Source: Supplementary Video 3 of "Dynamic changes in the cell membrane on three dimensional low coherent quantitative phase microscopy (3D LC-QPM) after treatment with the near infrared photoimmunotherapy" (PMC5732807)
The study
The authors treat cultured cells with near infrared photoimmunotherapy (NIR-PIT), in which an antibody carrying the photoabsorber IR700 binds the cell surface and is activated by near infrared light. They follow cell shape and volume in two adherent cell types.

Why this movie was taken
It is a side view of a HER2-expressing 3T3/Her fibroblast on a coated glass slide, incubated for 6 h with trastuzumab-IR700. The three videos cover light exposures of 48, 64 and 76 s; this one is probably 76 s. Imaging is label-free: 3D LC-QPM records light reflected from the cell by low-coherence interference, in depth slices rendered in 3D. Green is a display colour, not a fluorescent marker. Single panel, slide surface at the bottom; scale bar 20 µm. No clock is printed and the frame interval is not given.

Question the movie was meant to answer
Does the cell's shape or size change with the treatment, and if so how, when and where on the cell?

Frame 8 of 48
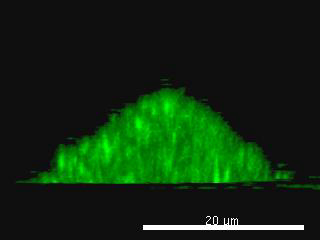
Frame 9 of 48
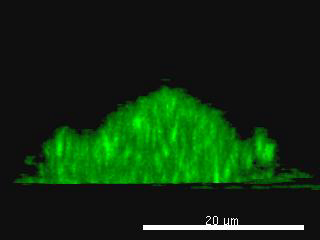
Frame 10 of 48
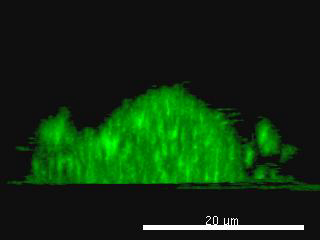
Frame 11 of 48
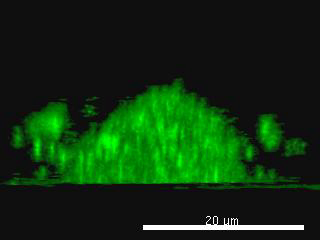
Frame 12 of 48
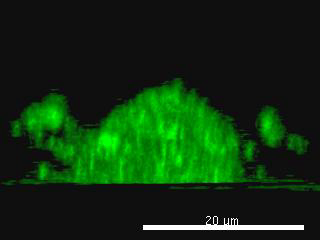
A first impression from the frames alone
The peripheral cytoplasm seems to be lifted bodily on a clear compartment that grows beneath it. A bright patch in the low shoulder at frames 8-9 can be followed into the larger lobe and up to its cap by frame 14. Over the same frames, the space between it and the slide goes dark. The opposite knob rises over a dark gap in a similar way. A classic bleb starts as clear fluid pushed outward under bare membrane. Here reflective, possibly organelle-bearing, material is already in the rising cap and the clear zone opens below it. A water-filled vacuole, a basal or peripheral bleb, or a released margin curling upward could each do this. The later sinking of the caps and filling of the gaps would then be the same compartment draining or mixing. The patch's identity from frame to frame is inferred, and poor light return from steep walls could exaggerate the dark space.

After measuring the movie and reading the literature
Floating caps are possibly roofs of clear blebs
After light treatment, bright caps rise from both edges of one dying cell over dark spaces and then sink back; they are more likely the reflecting roofs of large water-filled blebs than flying fragments or a lifted cell margin, but this was not tested with dyes.

What could not be tested comes first: there is no dye, raw depth slice or untreated movie, so the content of the dark space stays unknown.

A fibroblast treated with antibody-targeted light swells. At 2 of 2 margins bright material climbs above the slide with a black space below, then sinks. The first reader proposed that peripheral cytoplasm is lifted on a clear compartment.

The observation holds for this cell. The left bright point rises from 2.5 to 9.7 um over frames 8-14, almost vertically; tracking back from the late cap ends in the early shoulder. The right knob reaches 7.8 um. A body patch hardly moves. Unlit height beneath the roofs grows from under 0.1 to 3.9 um on both sides, then shrinks. Two results weaken the claim that one parcel is carried: forward tracking from frame 9 misses the cap on both sides, and on the left the signal doubles. On the right it moves up without gain.

The mechanism is inferred. The instrument sees light returned from above, so a watery balloon should show mainly its roof. In Fig. 2A a transparent bulge in one cell goes with a floating crescent; in Fig. 1A floating patches lie at two ends marked as blebs. Of six caps in three movies, three sink back near the same place, two plateau near the top of the volume and one leaves it. I favour large dilute blebs still attached to this cell, about 65%, with cytoplasm possibly carried in the roof. Against that, this cell's own top view in Fig. 1C shows blobs and no bleb outline, and the caps are thick for a bare membrane. Water influx and GFP dilution in NIR-PIT were measured in PMC5354669, the nearest other paper I opened; the osmotic cause was not tested here.

Fig. 1C shows this cell and labels the caps flying fragments, stating rupture without prior blebs. For these two caps the label fits poorly: they grow from the shoulder, rise for about 155 s and sink together. Real release may occur elsewhere, as the video 2 flank cap suggests. The paper allows that blebbing at high dose may have been missed.

A vacuole or basal bleb, or a peeled margin, remains possible. A thin bright layer left on the slide argues against full peeling.

What is new is small: the rise-and-fall record of two caps and gaps in one cell, and a doubt, for this cell only, about calling them fragments. Osmotic blebbing before lysis is already known.

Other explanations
Detached (flying) fragments, the authors' label: about 12%. For: gaps all round the right knob; no bleb outline in Fig. 1C; 1 of 6 caps leaves the volume and 2 of 6 plateau. Against here: 2 of 2 caps grow out of the shoulder, rise over about 155 s and sink together.
Vacuole or basal (inverse) bleb under the cytoplasm: about 10%. For: bright roof present before the gap opens. Against: no lower wall seen; bulges in Figs 1A and 2A lie beyond the cell outline. Not excluded.
Margin released from the slide, gap open to medium: about 8%. For: right-side signal is conserved; lit width at 0.7 um falls 35.8 to 27.8 um in frames 9-12. Against: a thin bright layer stays on the slide under the gaps, and width recovers to about 30 um.
Pure rendering, threshold or focus artefact: about 5%. Against: steady slide line, smooth tracks from frame 10, two sides, three movies. Unseen walls could exaggerate the dark space.

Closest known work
PMC5732807 (source, opened in full): same cell, caps marked as fragments; no gap or cap kinetics.
PMC5354669 (nearest other paper, opened by passages): 3T3-HER2 cells with the same antibody conjugate, LC-QPM and light-sheet; water influx, GFP dilution, blebs then rupture, swelling blocked by dextran. Left as new: the height-time course of the caps and the gap beneath them in one cell, and the reading of fragments as bleb roofs, which is inferred. I did not see its figures or videos.
PMC8293990 (opened by passages): osmotic swelling and blebbing in pyroptotic astrocytes; different trigger.
Not opened, search listing only: PMC9944300 (inverse blebs and giant vacuoles), PMC7817837 (fluid cytoplasm in expanding blebs), PMC10987646 and PMC12779560 (lytic death, membrane rupture).

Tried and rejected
Forward tracking from frame 9 went to lower structures on both sides; I rely on the backward track and brightest-point trace, and say that identity in frames 8-10 is only probable. Fixed-amount test: passed on the right, failed on the left. Cap thickness is not decisive: objects about 3-5 um high occur in all three movies, so axial blur may contribute. A burst at frame 14-15 is suggested by the joint reversal and the largest frame difference since the blank frames (10.0), but debris crosses at frames 15-16, so it is not claimed. Video 1 plateaus lie near the top of the imaged volume.

